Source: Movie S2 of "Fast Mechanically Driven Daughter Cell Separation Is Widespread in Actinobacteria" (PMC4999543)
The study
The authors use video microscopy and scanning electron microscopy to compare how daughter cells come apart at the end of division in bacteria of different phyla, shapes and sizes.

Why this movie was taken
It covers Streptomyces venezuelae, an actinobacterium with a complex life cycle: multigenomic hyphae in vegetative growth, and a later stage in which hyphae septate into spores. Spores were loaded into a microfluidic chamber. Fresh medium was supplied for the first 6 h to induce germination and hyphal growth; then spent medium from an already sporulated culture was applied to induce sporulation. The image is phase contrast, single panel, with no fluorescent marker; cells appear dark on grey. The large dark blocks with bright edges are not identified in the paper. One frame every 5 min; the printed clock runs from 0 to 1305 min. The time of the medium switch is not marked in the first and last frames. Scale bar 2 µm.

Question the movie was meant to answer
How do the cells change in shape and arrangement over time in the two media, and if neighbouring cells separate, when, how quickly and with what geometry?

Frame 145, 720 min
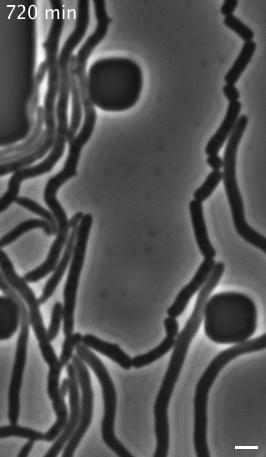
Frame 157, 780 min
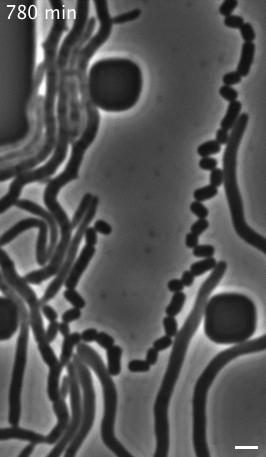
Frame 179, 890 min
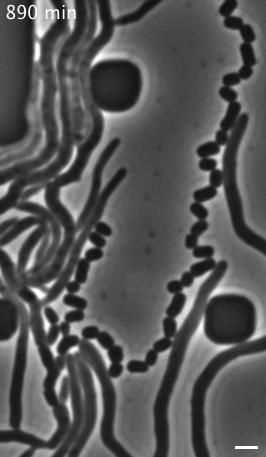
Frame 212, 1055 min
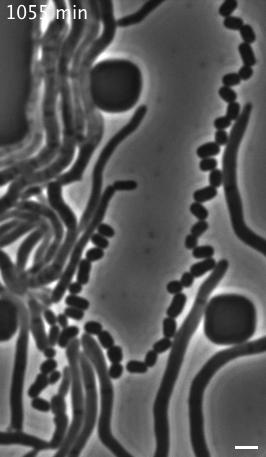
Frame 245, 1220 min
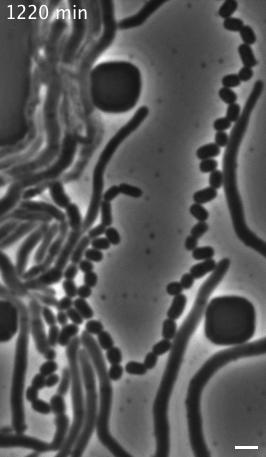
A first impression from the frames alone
An arrested tip restarts after about three hours and builds a thinner tube while its neighbour has become spore-like compartments. Seen: the tip stands still from roughly 650 min to near 965 min, then adds about 2 µm by 1220 min and still advances at about 0.5 µm per hour at 1305 min. The new wall is visibly narrower than the old shaft, and the shaft does not fragment. Known: tip arrest normally precedes sporulation septation. Inference: arrest and commitment to sporulate are separable. The restart overlaps with paling of older compartments, so released nutrients may feed it, or a smaller polar assembly may have re-formed at the old tip. Both explanations are untested.

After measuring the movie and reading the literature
A stalled bacterial filament slowly starts growing again
In medium that made a neighbouring filament break into spores, one Streptomyces filament slowed to a near-complete stop for about two hours, showed one cross-wall behind its tip, and then grew about 4 µm from the same tip, while the only other stalled filament that could be tracked barely moved.

The restart is real but rests on one event: 1 of 2 trackable arrested tips in one movie. The other movie cannot test it, and no marker is present, so cause and mechanism are untested.

I removed stage drift using two fixed posts and traced the hypha with a kymograph. The tip did not simply stop at 650 min. It slowed from about 5 to 1 µm/h by 660-690 min and kept creeping, adding about 1.5 µm before a near-standstill at about 800 min. It then held still to within 0.011 µm SD (790-880 min), although a fit over the wider window 760-960 min still gives 0.04 µm/h. Movement rises above noise at 930 min and is obvious by 960-1000 min. Growth then runs at roughly 0.5-1.1 µm/h, giving 3.2 µm by 1220 min and 3.9 µm by 1290 min.

Sliding is ruled out by an internal landmark: a cross-wall about 6.5 µm behind the tip stays fixed to within 0.17 µm while the tip advances. The new tube is narrower, but by how much depends on the method: clearly so with a fixed grey threshold, and only by about 0.1 µm with a relative one. Young tubes in this movie also widen with age, so the thinness is weak evidence for a smaller growth zone.

The cross-wall, which the reader missed, becomes visible at about 880-900 min, before the restart. A sibling hypha by the right-hand post makes one at about 920-940 min, and two more do so at a similar time by eye. The sibling also arrested and lies against the same spore chain, yet it crept at only 0.04-0.09 µm/h without a step up. A cross-wall is therefore not sufficient, and released nutrients alone are a poor explanation. A neighbouring compartment snapped away at about 915-935 min; the timing fits mechanical release, but the space ahead was already open.

The simplest reading is that a vegetative hypha paused and resumed. It has a single cross-wall rather than a ladder and never fragments, so nothing shows it had begun to sporulate. At least three other tips that stopped did go on to fragment.

The source paper does not mention the restart; Fig. S4 shows both arrested tips at 710-725 min without comment. Normally, cessation of growth coincides with Z-rings and gives spores in about 150 min. Arrest followed by a narrow apical outgrowth is known in a related actinomycete under osmotic stress. This is a new case of a known kind.

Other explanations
1. Drift, focus change or sliding: excluded as main cause; posts and cross-wall stay fixed. 2%.

2. Nutrients released by paling compartments: overlap in time only. The sibling tip beside the same spore chain crept at only 0.04-0.09 µm/h with no step up. Local supply may differ; not tested. 15%.

3. Mechanical release: the compartment touching the tip snapped at frames 184-188 (about 915-935 min), just before movement exceeded noise at 930 min. That timing is in favour. Against: space ahead was open from frame 150, and the first release at 720-745 min restarted nothing. 12%.

4. The cross-wall isolates the apical compartment and lets it regrow: it precedes the restart in 1 of 1, but the sibling made one at about 920-940 min and did not restart: not sufficient. 12%.

5. A chamber-wide change at about 880-940 min: cross-walls appear close together in two measured hyphae, and by eye in two more around frames 183-190. It does not explain why only one tip restarted. 30% as contributor.

6. Osmotic-type arrest and polarity reset: known precedent, but no osmotic change reported and no extruded cells seen. 10%.

These can overlap.

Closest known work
Nearest, PMC6279842 (passages opened): Kitasatospora viridifaciens. Same: transient arrest of the leading tip, later a narrow branch from the apical region, hypha reinitiates growth. It also cites arrest and relocation of growth after osmotic upshift. Differs: hyperosmotic stress, wall-deficient cells extruded, a branch rather than a straight extension of the old tip.

PMC4852455 (opened): S. venezuelae sporogenic hyphae extend at 7.6 µm/h; growth cessation coincides with Z-rings and spores separate about 150 min later. Here no spores formed in about 8 h.

PMC5157956 (opened): 8% of wild-type branches stop extending, mostly when short; the passages found give no resumption.

PMC8748795 (opened): vegetative cross-walls every 20-30 µm; same spent-medium method.

PMC3297577 (opened): word search for arrest and restart found no match.

PMC6262040 and PMC13432765: search listing only, not opened.

Left as new: one instance of axial regrowth from an arrested old tip in spent medium without a reported osmotic shock.

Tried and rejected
Drift or sliding (rejected). Left-hand pair of tips as a second restart (rejected: one is a new branch, the other shows a brief slowdown against a neighbour; both later stop and fragment). Top-centre branch as a restart (new branch). The sibling's measured jump near 720-745 min is a path artefact from sideways motion. An early cross-wall reading for the sibling used the wrong position and was redone. Width unchanged for 160 min: withdrawn, as one measure gives no change and others +0.05 to +0.08 µm. Tips of the other two hyphae with cross-walls overlap neighbours and could not be tracked.

